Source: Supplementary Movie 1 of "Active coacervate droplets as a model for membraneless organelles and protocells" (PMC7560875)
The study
The authors build a cell-free model of membraneless organelles by mixing a short peptide (Ac-FRGRGRGD-OH) with poly-U RNA in MES buffer at pH 5.3. A chemical fuel, EDC, converts the peptide's aspartate into an anhydride, changing its net charge from +1 to +3; the anhydride hydrolyses back to the starting peptide in water.

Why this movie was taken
To follow individual peptide–RNA droplets over time after one dose of fuel. The sample is 23 mM peptide and 4.1 mM poly-U (per uridine). The movie description gives 25 mM EDC; the main text gives 20 mM for its faster time-lapses, so the exact dose is uncertain. Single-panel confocal fluorescence on a PEG-coated glass slide at about 24 °C. The only marker is Cy3-A15 hybridised to the poly-U, so signal reports RNA; the false colours appear to run from dark blue/purple (low) to yellow/white (high). No cells are present. Printed clock, apparently min:s, runs from 01:20 to 17:07; its zero is presumably fuel addition. Scale bar 5 µm.

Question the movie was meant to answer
How do the number, size, shape, internal appearance and RNA signal of the droplets behave over time after fuel is added?

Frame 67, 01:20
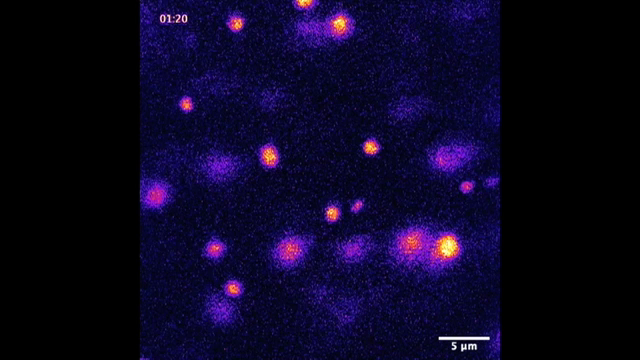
This is a cell-free system in which a chemical reaction decides whether RNA stays dissolved or condenses. At rest the arginine-rich peptide carries a net charge of only +1, too weak to hold the polyanionic poly-U in a separate phase. EDC turns its aspartate into an anhydride, removing two negative charges, and the resulting +3 peptide can bridge RNA chains into a liquid coacervate. Water hydrolyses the anhydride continually, so droplets should last only while fuel offsets that loss; the experiment asks how individual droplets grow, look and disappear as one dose runs down.

By 01:20 activation has evidently outpaced hydrolysis, because poly-U, reported by hybridised Cy3-A15, is already concentrated in many separate, mostly round droplets about 1–2.5 µm across, with little signal between them. Rounding fits a liquid with surface tension. The broad, faint patches are probably droplets above or below the focal plane, so their dimness need not mean less RNA. Nucleation happened before this frame, and the largest droplets have probably already grown by fusion as well as by uptake of new material. Two droplets lie close together, but their overlap may be in depth, so I can't call it fusion. No internal cavities are resolved.

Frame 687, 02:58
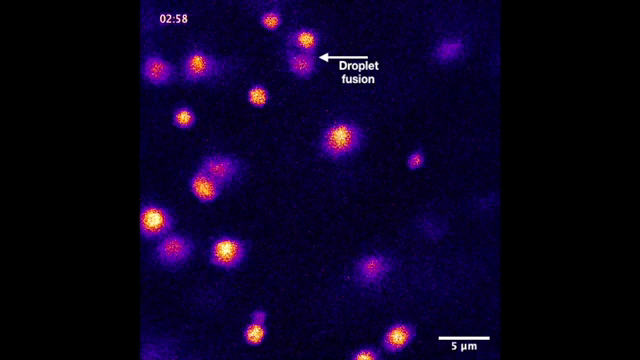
The droplets are still in the fuel-sustained phase, and encounters between them now look set to coarsen the population. EDC is probably still re-forming anhydride at least as fast as water removes it, since poly-U remains concentrated in round droplets with little signal between them. Many in-focus droplets are about 2–3 µm across, somewhat larger than before. Because droplets keep drifting through the field and the focal plane, I can't follow one droplet's growth or treat their count and brightness as measures of total condensed RNA.

The authors mark one touching pair as fusing. The two lobes are still distinct and differ in RNA signal, so this frame shows contact at most, with the dimmer partner probably lying slightly out of focus. If they do merge, surface tension should pull the pair into one sphere, lowering interfacial area without needing new RNA. Other close pairs may only overlap in depth. No internal cavities are resolved.

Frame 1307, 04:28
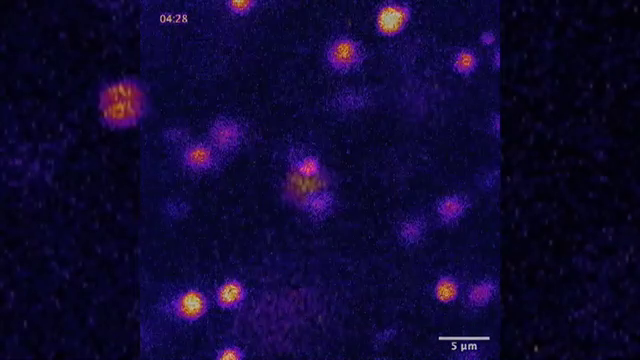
The droplets behave as liquids that coalesce while fuel still sustains them. The pair the authors marked at 02:58 merges: two touching lobes at 02:59 are one round, brighter droplet about 3.1 µm across by 03:00. Its total RNA signal is within about 5% of the two lobes added together, as expected if RNA and activated peptide pool into one sphere rather than one partner leaving focus.

A second, smaller event follows. Around 04:12 the authors mark a droplet about 1.6 µm across beside a much fainter neighbour; by 04:18–04:19 the two form one elongated body, by 04:22 it is compact, and by 04:24 it is a slightly oval droplet about 2.2 µm across. Surface tension pulling merged liquid toward a sphere gives this order within a few seconds. Part of it happens out of focus, so it is less secure than the first.

Otherwise there is no clear net change. Poly-U stays concentrated in round bodies, the sharper ones about 2–3 µm across, with smaller ones remaining, so anhydride supply has evidently not dropped below what condensation needs. Droplets move in and out of focus throughout, which explains swings in their apparent number. The large mottled bodies at 04:28 are a cross-fade from another view, not cavities or RNA loss.

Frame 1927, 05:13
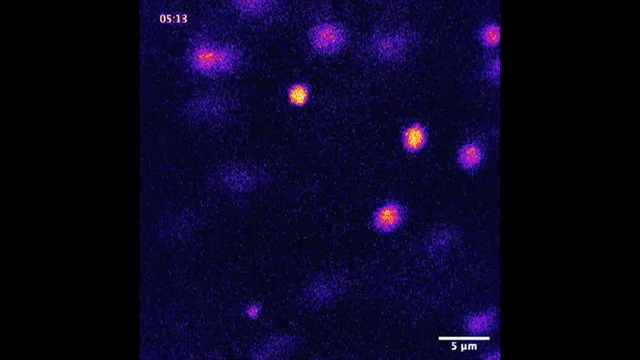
The system stays in its fuel-sustained phase, and the new view adds detail on a fusion already seen rather than a new one. The enlarged sequence without a clock replays the pair marked at 04:12, from about 04:12 to 04:22. The small droplet and its fainter neighbour become one elongated body, then a more compact one. That is the order expected when RNA and activated peptide flow across the contact and surface tension rounds the merged liquid. The faint haze beside the product is not a lost partner: it is a separate, larger droplet that had come into focus on its own by 04:24. The pair is dim at times, so part of the merger passes out of focus.

From 04:28 to 05:13 there is no clear net change. Poly-U stays concentrated in compact, roughly round droplets, the sharper ones about 2–3 µm across, with a small, fainter one remaining, so anhydride supply probably still sustains condensation. Fewer bright droplets are in view at the end, but their number shifts as they drift through the focal plane, so this isn't evidence of dissolution. One lopsided body may be another contact or just overlap in depth. No internal cavities are resolved.

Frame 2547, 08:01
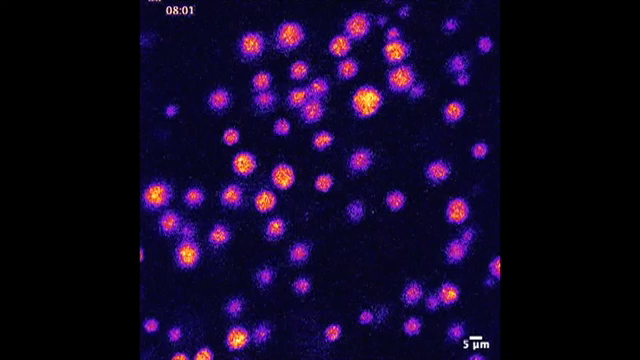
The droplets are still being sustained by fuel at 08:01. Poly-U sits in dozens of round, well-separated droplets with almost no signal between them, so enough +3 peptide evidently remains to hold the RNA condensed.

The view switches to a wider field between 06:13 and 07:06, so the apparent surge in number is not a burst of nucleation. By the bar printed here the droplets would be about 5–11 µm across, but their motion argues against that. Their random movement carries them about three to four times farther per step than spheres that large should diffuse in a watery medium, whereas the earlier droplets moved about as far as their printed size predicts. The bar in this view probably overstates size about twofold, which would make most droplets roughly 2–5 µm across. Fusion and continued uptake may have coarsened the population modestly, but a leap to 11 µm isn't established.

Several droplets look as if they touch in pairs or clusters. A lobed body at 07:38 is a large droplet with a smaller one overlapping it; the small one emerges as a separate droplet by 07:40 and stays separate through 07:55, so this was overlap in depth rather than coalescence. The droplets look grainy, as noise would make them, with no resolved cavities.

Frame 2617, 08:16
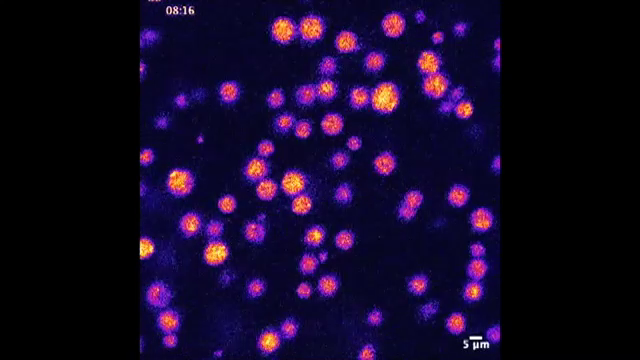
The droplets stay condensed and mobile, but I see no clear fusion over these 15 s, so contacts are outnumbering mergers. A three-droplet cluster present at 08:01 came apart: its members stayed distinct and by 08:16 one had moved well clear of the others. They were probably overlapping in depth or only transiently close.

Other neighbours have drifted together, including two large droplets that now lie side by side, each still round. Coalescence needs the thin layer of water between droplets to drain, and the net charge on their surfaces might slow that, but a small offset in depth would look the same.

The largest droplet keeps its width and an intense RNA signal, so there is no sign that anhydride loss is shrinking it yet; it measures about 11 µm by the printed bar, though its true size is probably nearer 5 µm. Smaller droplets brighten and fade within seconds as they cross the focal plane, which is too erratic to indicate RNA exchange. The fine grain inside most droplets changes from frame to frame, consistent with noise rather than cavities. One droplet near the lower left edge looks slightly duller inside at 08:16, too faintly to call it hollow.

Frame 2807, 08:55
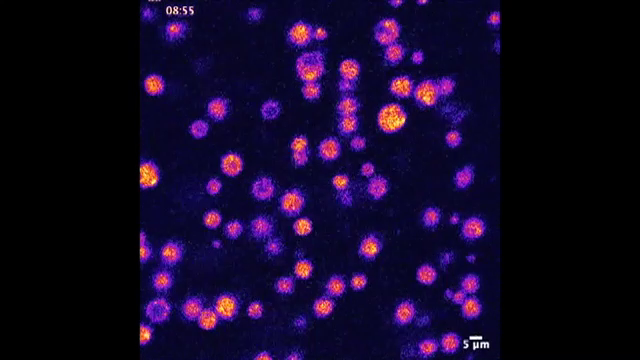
Some droplets are now hollowing out, the first sign that they are leaving the steady, fuel-sustained state. A large droplet near the lower left edge, slightly duller in its centre at 08:16, becomes a ring of RNA signal by about 08:23 and stays one through 08:55. A second, nearer the centre, follows within seconds. Because the dark cores persist as the droplets drift, they are real RNA-poor interiors, unlike the flickering grain. Several others, including a large one near the top, now also have dim centres or one dim side.

Probably anhydride is being hydrolysed faster than the dwindling EDC replaces it. With fewer +3 peptides binding the RNA, a dilute phase could separate inside the droplet before its contents can escape, leaving a condensed shell. In related droplets run on this peptide cycle, vacuoles are explained this way, with osmotic pressure building up inside as peptide is deactivated (PMC9828839).

The change is not synchronous: the largest droplet, about 11 µm by a printed bar that probably overstates size, is still filled and bright, though its RNA is often brighter on one side. Size alone therefore doesn't decide which droplets hollow. I see no clear fusion or fragmentation.

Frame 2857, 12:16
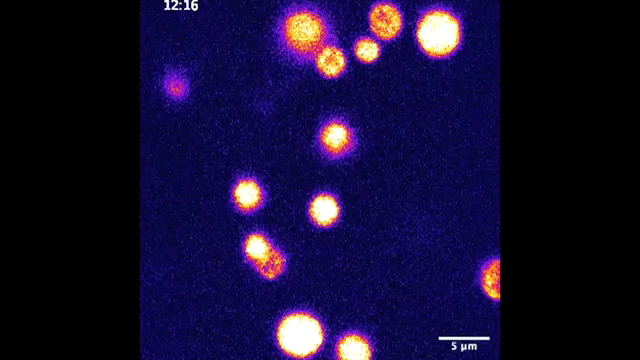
Hollowing spreads further before the view changes. By 09:03 the large droplet near the top has a thin-rimmed, RNA-poor side, with its RNA signal gathered on the opposite side. Uneven loss of peptide–RNA binding as anhydride runs down could cause this, though a second droplet overlapping in depth could mimic it. The largest droplet again shows a bright patch at one edge, but similar patches came and went there from about 07:36, so this is not clearly a step toward hollowing.

The 12:16 view is more magnified and was probably taken in another field or sample. Here poly-U is still condensed in round droplets, about 3–5 µm across, and most look filled. Enough activated peptide therefore seems to remain in this view, so hollowing does not lead to prompt, universal dissolution. I can't claim that hollow droplets refilled or shrank, because none can be followed across the gap. These sizes also give no ground for shrinkage from the wide view, whose bar was doubtful. Signal in the brightest is saturated, which could hide small cavities; a few dimmer ones look mottled inside, possibly early vacuoles or just noise. One close pair remains two-lobed, so fusion isn't shown.

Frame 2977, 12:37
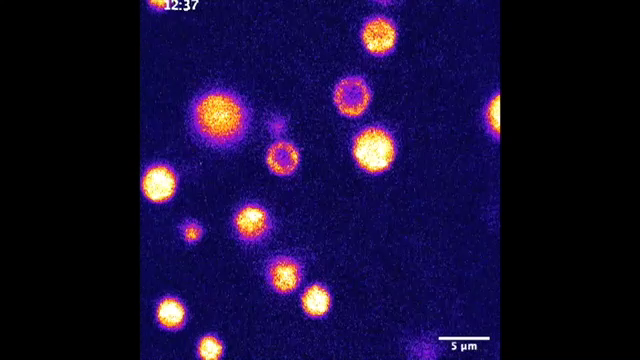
Individual droplets are now hollowing within about 20 s. At least two of the dimmer ones, about 3 µm across and mottled at 12:16, had a dark centre by 12:26–12:29 and a complete RNA ring by 12:37. I can follow them through a shift of the whole field, and the cores persist as the droplets move, so the mottling I had left open as noise was probably early vacuolation.

The outer width stays the same or increases slightly, so the RNA is rearranging rather than the droplet simply shrinking. Probably, anhydride hydrolysis weakens peptide–RNA binding and small dilute pockets form inside and merge into one core. The core's signal stays above the surroundings, from residual RNA or light from the shell above and below.

Brighter neighbours, including one about 4 µm across, remain filled though a little less saturated, so hollowing is not synchronous and the cause of the difference is unclear. The two-lobed pair separated without fusing.

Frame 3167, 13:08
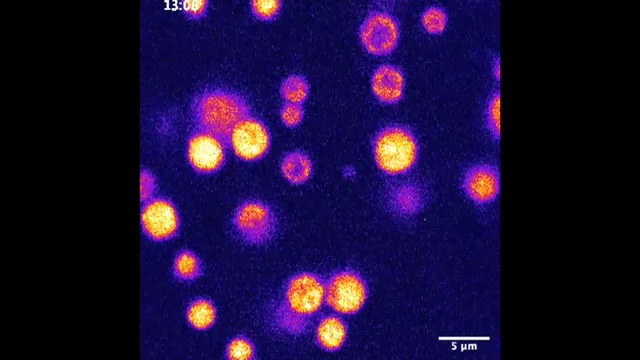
Hollowing is now reaching droplets that were filled, though still out of step. The upper droplet, about 3.5 µm across and filled at 12:37, develops a duller centre over roughly 20 s and by 13:08 is a complete RNA ring with no loss of width. One of the lower touching droplets, saturated at about 12:41, loses that saturation and gains small dark patches that persist as it drifts. They are probably vacuoles at an earlier stage of the same path, so many small dilute pockets may precede a single core.

Other filled droplets, including the 4 µm one, also dim slightly. This fits falling anhydride loosening peptide–RNA binding, but bleaching or focus could contribute.

The two existing rings are dimmer, and by 13:08 look slightly narrower with less distinct cores. They may be starting to contract, or the focal plane may now cut them off-centre. Clustered neighbours stay separate, so I see no fusion; new arrivals have probably drifted in rather than nucleated.

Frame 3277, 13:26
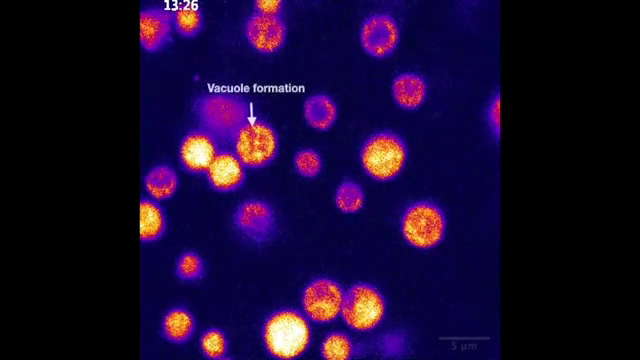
Vacuolation is advancing inside individual droplets without breaking them apart. The authors' marked droplet, about 4 µm across and nearly filled at 13:08, loses RNA signal and gains irregular dark patches by 13:26. In the lower touching pair, the left droplet's scattered patches give way to a broader RNA-poor region with a bright crescent opposite, at nearly constant width. This supports small dilute pockets growing and merging inside the condensed phase, probably because anhydride loss weakens peptide–RNA binding faster than the contents can escape.

The stages remain unsynchronised: the upper ring keeps its size and core, while a 4.4 µm droplet that came into focus at the bottom stays filled and saturated.

The 13:08 hint of ring contraction is now mixed. One small central ring narrows slightly and loses its distinct core, while another dim one regains a clear core, so focus probably explains at least part of it. The lower pair and the upper cluster touch without merging.

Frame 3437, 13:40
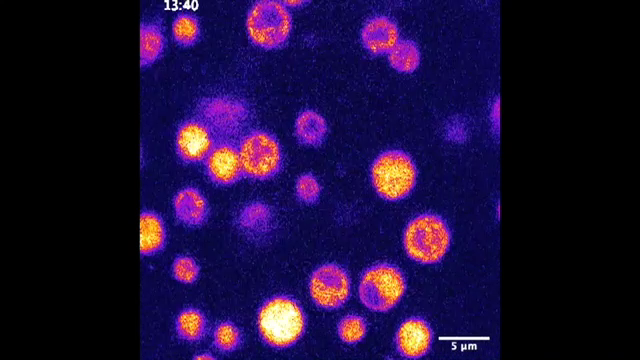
Vacuoles are now coalescing into rounder compartments inside droplets that stay intact. In the right droplet of the lower pair, the RNA-poor region shifts from the side facing its neighbour to the underside by about 13:35. By 13:40 it is a distinct round vacuole, roughly 2 µm across, held off-centre behind a thin RNA rim. The rounding fits surface tension acting on a liquid inside a liquid; the shift means the vacuole moved or the whole droplet turned. The pair has separated, so the dim side was not an overlapping neighbour.

The marked droplet's scattered patches give way to a broader dim centre, and the 4 µm droplet at right, still mostly filled at 13:26, gains dark patches while widening slightly. Water entering faster than RNA leaves could do this, though focus might explain the widening.

One small, dim droplet near the centre narrows and fades to a trace. It could be the first dissolution, but may have left focus. The brightest droplet stays filled, so hollowing remains unsynchronised.

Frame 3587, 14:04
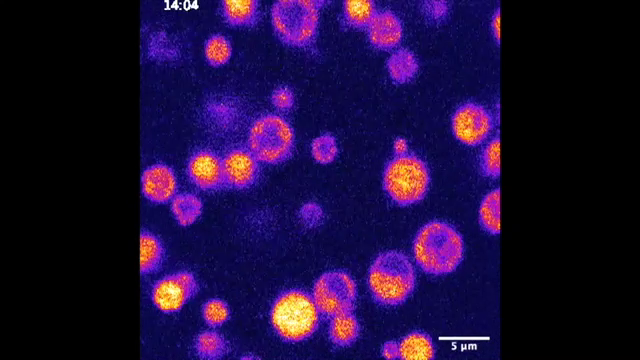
Vacuoles are merging into single, large compartments, and most droplets remain intact with them inside. The right-hand droplet, about 4.6 µm across and patchy at 13:40, clears into one broad RNA-poor core behind a thin rim by 14:04, with no clear loss of width. The marked droplet in the upper cluster follows the same route. Retained width means RNA is rearranging within the droplet, probably as anhydride loss lets dilute liquid separate inside the condensed phase.

The lower droplet with the round vacuole looks filled around 13:52–13:56, then shows a wide RNA-poor region on its upper side. Its vacuole probably moved out of the focal plane and back as the droplet turned, so this is probably not refilling. A filled-looking droplet may therefore hide an off-plane vacuole.

The first sign of breakdown comes at the upper left edge. A dim body still visible at 13:58 gives way to faint patches by 13:59–14:00, and by 14:04 they form a ragged, uneven outline instead of a round one. Its shell has probably failed, although one droplet leaving and another drifting in can't be excluded.

The small ring near the centre narrows from roughly 3.2 to 2.6 µm, suggesting slow loss, though focus could explain it. The brightest droplet stays filled, and touching droplets still do not fuse.

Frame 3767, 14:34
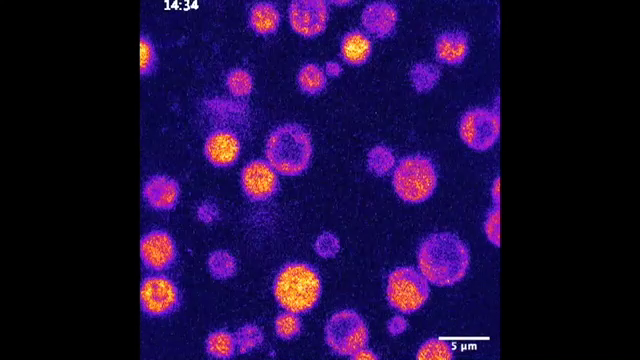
Breakdown has begun in a few droplets while the last bright, filled ones lose RNA signal or hollow. The ragged body at the upper left edge stays patchy and irregular from 14:04, thins by 14:20 and is only traces by about 14:23. A small, dim droplet near the lower left looks lobed and uneven by about 14:29. Lost roundness suggests that too little peptide–RNA bridging remains to hold these together.

The brightest droplet, saturated at 14:04, dims steadily to 14:34 while staying filled and about 4.6 µm across. A smaller bright one at lower left already has small dark patches by 14:05, a dull centre by about 14:17, and is a thick RNA ring by 14:34, with no loss of width. The droplet at far right gains a large off-centre vacuole, squeezing its RNA into a crescent.

The two large, thin-rimmed droplets keep or slightly increase their width as their rims dim, which fits water entering while binding weakens. Falling anhydride probably drives this, though bleaching could add to the dimming.

The small central ring I thought was shrinking vanishes within about 10 s. A similar dim droplet appears nearby at about 14:24, so leaving focus is at least as likely as dissolution. Touching droplets still separate or remain distinct, with no fusion.

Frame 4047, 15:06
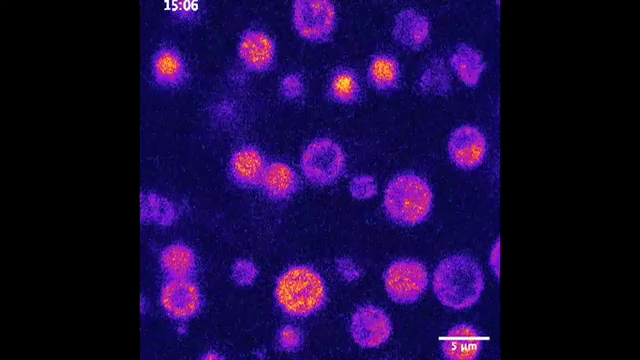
Breakdown is spreading, as more droplets can no longer hold a round, condensed shape. The authors mark one at the left edge as dissolving. About 3.6 µm across with a lopsided RNA signal at 14:34, it dims by 14:42, has a ragged outline by 14:50, and is only faint, uneven patches by 14:57. At 15:06 a dim, lobed body lies there, either its remains or a neighbour drifting in. It follows the same course as the upper-left droplet that frayed earlier. Lost roundness is better evidence of dissolution than dimming, which focus can mimic. Probably too little anhydride remains to bridge the RNA, so the thinned shell gives way and poly-U disperses. A droplet at upper right also dims and turns irregular, though it may have left focus meanwhile.

The brightest droplet dims further and gains small dark patches with no clear change in width, so even this late holdout appears to be starting to vacuolate. The central ring and the large thin-rimmed droplet persist with little change in width, so hollowing does not lead at once to collapse. Touching pairs remain two-lobed.

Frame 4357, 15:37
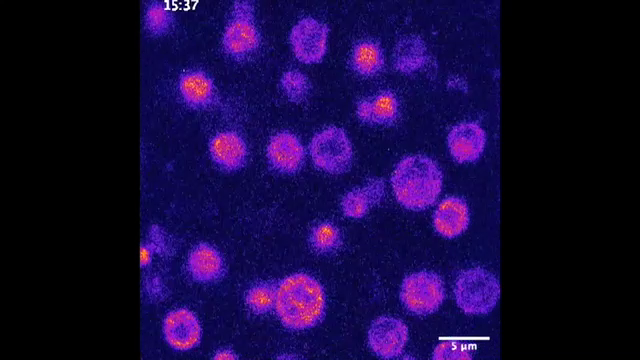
Dissolution is now clearer: some droplets break into pieces rather than shrink as spheres. The droplet at upper right, which I thought might be leaving focus, is marked by the authors as dissolving. It turns ragged by about 15:12, scatters into faint RNA patches by 15:21–15:28, and leaves only traces by 15:37. Its dim neighbour breaks up even sooner, as does the lobed body at the left edge. Probably, with too little anhydride left, peptide–RNA bridging fails unevenly, so the thinned material separates into pieces that release their poly-U. Defocus alone would more likely blur a droplet than scatter it.

The brightest droplet loses more RNA signal, and its small dark patches grow into distinct vacuoles without loss of width, confirming that it is hollowing late. The large droplet right of centre also dims and widens slightly, perhaps taking up water. The central ring survives, so hollow droplets can persist while others collapse. Two small bright droplets near the top touch at about 15:21, then separate without fusing.

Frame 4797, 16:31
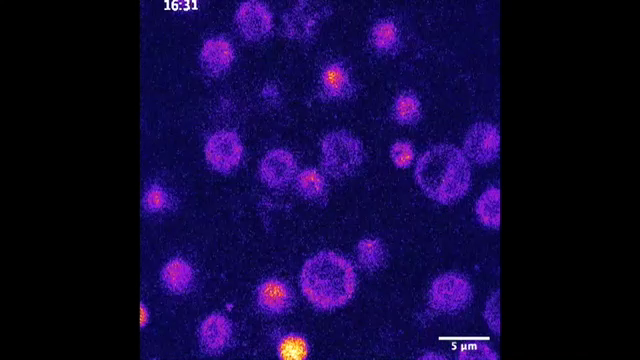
Hollowing and dissolution now run side by side, with swollen shells becoming common as peptide–RNA binding weakens. The late-holdout droplet's scattered vacuoles give way to one broad core, and it stays wide, about 5.4 µm by 16:31 against 4.6 µm at 14:34, while its RNA signal falls. The large droplet right of centre, dim but nearly filled at 15:37, opens a wide RNA-poor compartment by 15:49 and swells from about 5.0 to 5.6 µm, with a band of RNA still crossing it. Two filled droplets left of centre also become rings. Water entering probably dilutes the condensed phase, though bleaching may add to the dimming. In related droplets run on this peptide cycle, a poly-U phase likewise swells and then fragments as activated peptide is lost (PMC9828839).

The droplet the authors mark as dissolving near the top shows how a shell can fail: still a ring at 15:49, it turns ragged by 16:19 and is scattered RNA patches by 16:31, without first shrinking. The central ring persists, but fainter and less regular.

Several small droplets, about 2–3 µm across, still look filled, and one is saturated. Their vacuoles may escape more easily, but these could be off-centre slices of larger droplets.

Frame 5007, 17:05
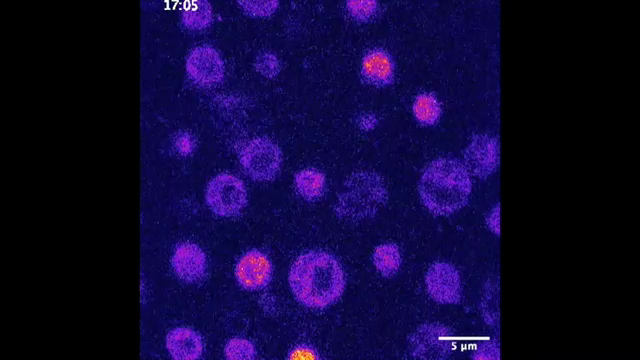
The peptide–RNA population is still breaking down droplet by droplet, and the long-lived central ring is now failing too. It dims and loses its clear core by about 16:40. By 17:05 it is an open, ragged patchwork about 5 µm across, up from roughly 4.2 µm at 16:31, so its poly-U is probably dispersing from a loosened shell rather than shrinking inward. Too little anhydride probably remains to keep the RNA bridged, and this ring's long survival suggests that hollowing can precede failure by minutes.

The large lower ring keeps its 5.4 µm width, while its core looks nearly filled around 16:53 and is small and sharp by 17:05. The vacuole probably moved through the focal plane; I wouldn't call this refilling. A bright, filled neighbour touches it at about 16:43, then separates without fusing.

One small droplet is bright at 16:55, dim at 16:59, brighter again at 17:04 and a trace at 17:05. Dissolving RNA would not return, so this is focal drift rather than loss. Other filled droplets persist, so dissolution is incomplete as the movie nears its end.

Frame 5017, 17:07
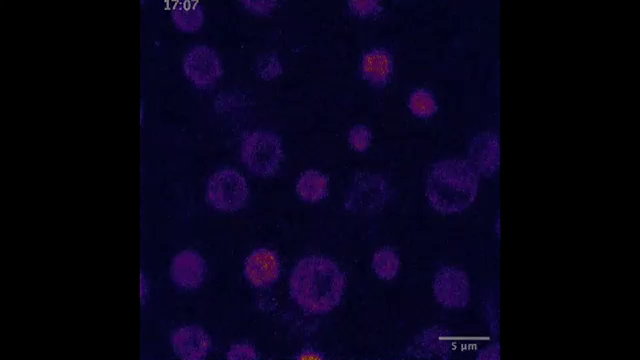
The movie ends with breakdown incomplete. In the roughly 2 s since 17:05, the collapsing central droplet thins further to a sparse, broken outline with almost no RNA in its middle, consistent with poly-U continuing to disperse as too little anhydride remains to bridge it. The overall dimming is a fade-out, since the clock and scale bar dim too, so it says nothing about RNA loss.

Other droplets keep their form. The large lower ring stays about 5.4 µm wide with its core, several other hollow shells persist, and compact filled droplets still carry the strongest RNA signal. Complete dissolution is therefore not shown here, though it would be expected once the fuel is spent.

Near the collapsing droplet, the small droplet that was only a trace at 17:05 has returned, while another at left vanishes. Changes this fast are most likely focal drift, so they say nothing about dissolution.

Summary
EDC converts the peptide to a +3 anhydride that condenses poly-U into liquid droplets, while hydrolysis continually reverses this. The droplets should therefore last only while fuel offsets hydrolysis. By 01:20 RNA was already concentrated in round droplets of about 1–2.5 µm. Through 05:13 they persisted at up to about 3 µm, and two marked pairs merged, one by 03:00 with its RNA signal conserved and a smaller one by 04:24. In a wider view from 07:06 the printed bar gives about 5–11 µm, but the droplets move too fast for that size, so they were probably about 2–5 µm. From about 08:20 some became rings with RNA-poor cores. In a closer view from 12:16, small vacuoles appeared out of step between droplets and merged into single compartments, while outer width held or rose slightly. RNA signal fell steadily in the followed droplets. From about 14:00 some droplets turned ragged and scattered into patches, while others persisted as shells or filled spheres to 17:07. Falling anhydride probably drives both hollowing and breakdown, but the movie measures neither fuel nor peptide. The same peptide–RNA droplets were reported to grow by fusion, form vacuoles around 10 minutes and then divide (PMC9400878).

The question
The movie answers this partly. Internal appearance and shape are clearest: filled, round droplets (01:20, 08:16) become patchy or hollow (13:08), then some lose their outline (14:04–14:23, 15:06–15:37, 17:05–17:07). RNA signal falls in followed droplets, including the late-hollowing one (14:04–16:31), though bleaching and focus may contribute. The final dimming is a fade-out. Size is only partly answered: early fusions and the larger droplets at 12:16 suggest coarsening to about 3–5 µm, but magnification, and probably field or sample, changed between views, and the wide view's bar is doubtful. Late droplets hollow or swell more often than they clearly shrink. Number is not answered, because droplets drift through focus. Nucleation and complete dissolution are not shown.

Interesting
1. Some hollow droplets widen before or during failure: the late-hollowing one goes from about 4.6 to 5.4 µm (14:34–16:31) and a neighbour from about 4.5 to 5.6 µm. Water may enter faster than RNA leaves; osmotic pressure is invoked for vacuoles in related droplets (PMC9828839). I'm moderately confident in the widening and unsure of its cause. Z-stacks with a labelled peptide and an inert volume tracer would test it.

2. Hollowing is unsynchronised, and many small droplets (about 2–3 µm) stay filled late. Dilute pockets might escape more easily over short distances. Confidence is low, because off-centre slices look smaller and filled, size did not fully predict hollowing earlier, and related droplets were reported to decay together whatever their volume (PMC9400878). Tracking size-sorted droplets held in microwells in 3D would test this.

3. Many apparent contacts in later views separate without merging (08:16, 12:37, 15:21), despite the two early fusions. Related droplets fused more slowly with more fuel (PMC9400878), so fuel running down would not by itself explain slower merging; surface charge or overlap in depth might. Separation is clear, but true contact is not. Pushing droplets together with optical tweezers at different fuel ages, with FRAP and zeta-potential measurements, would separate these explanations.

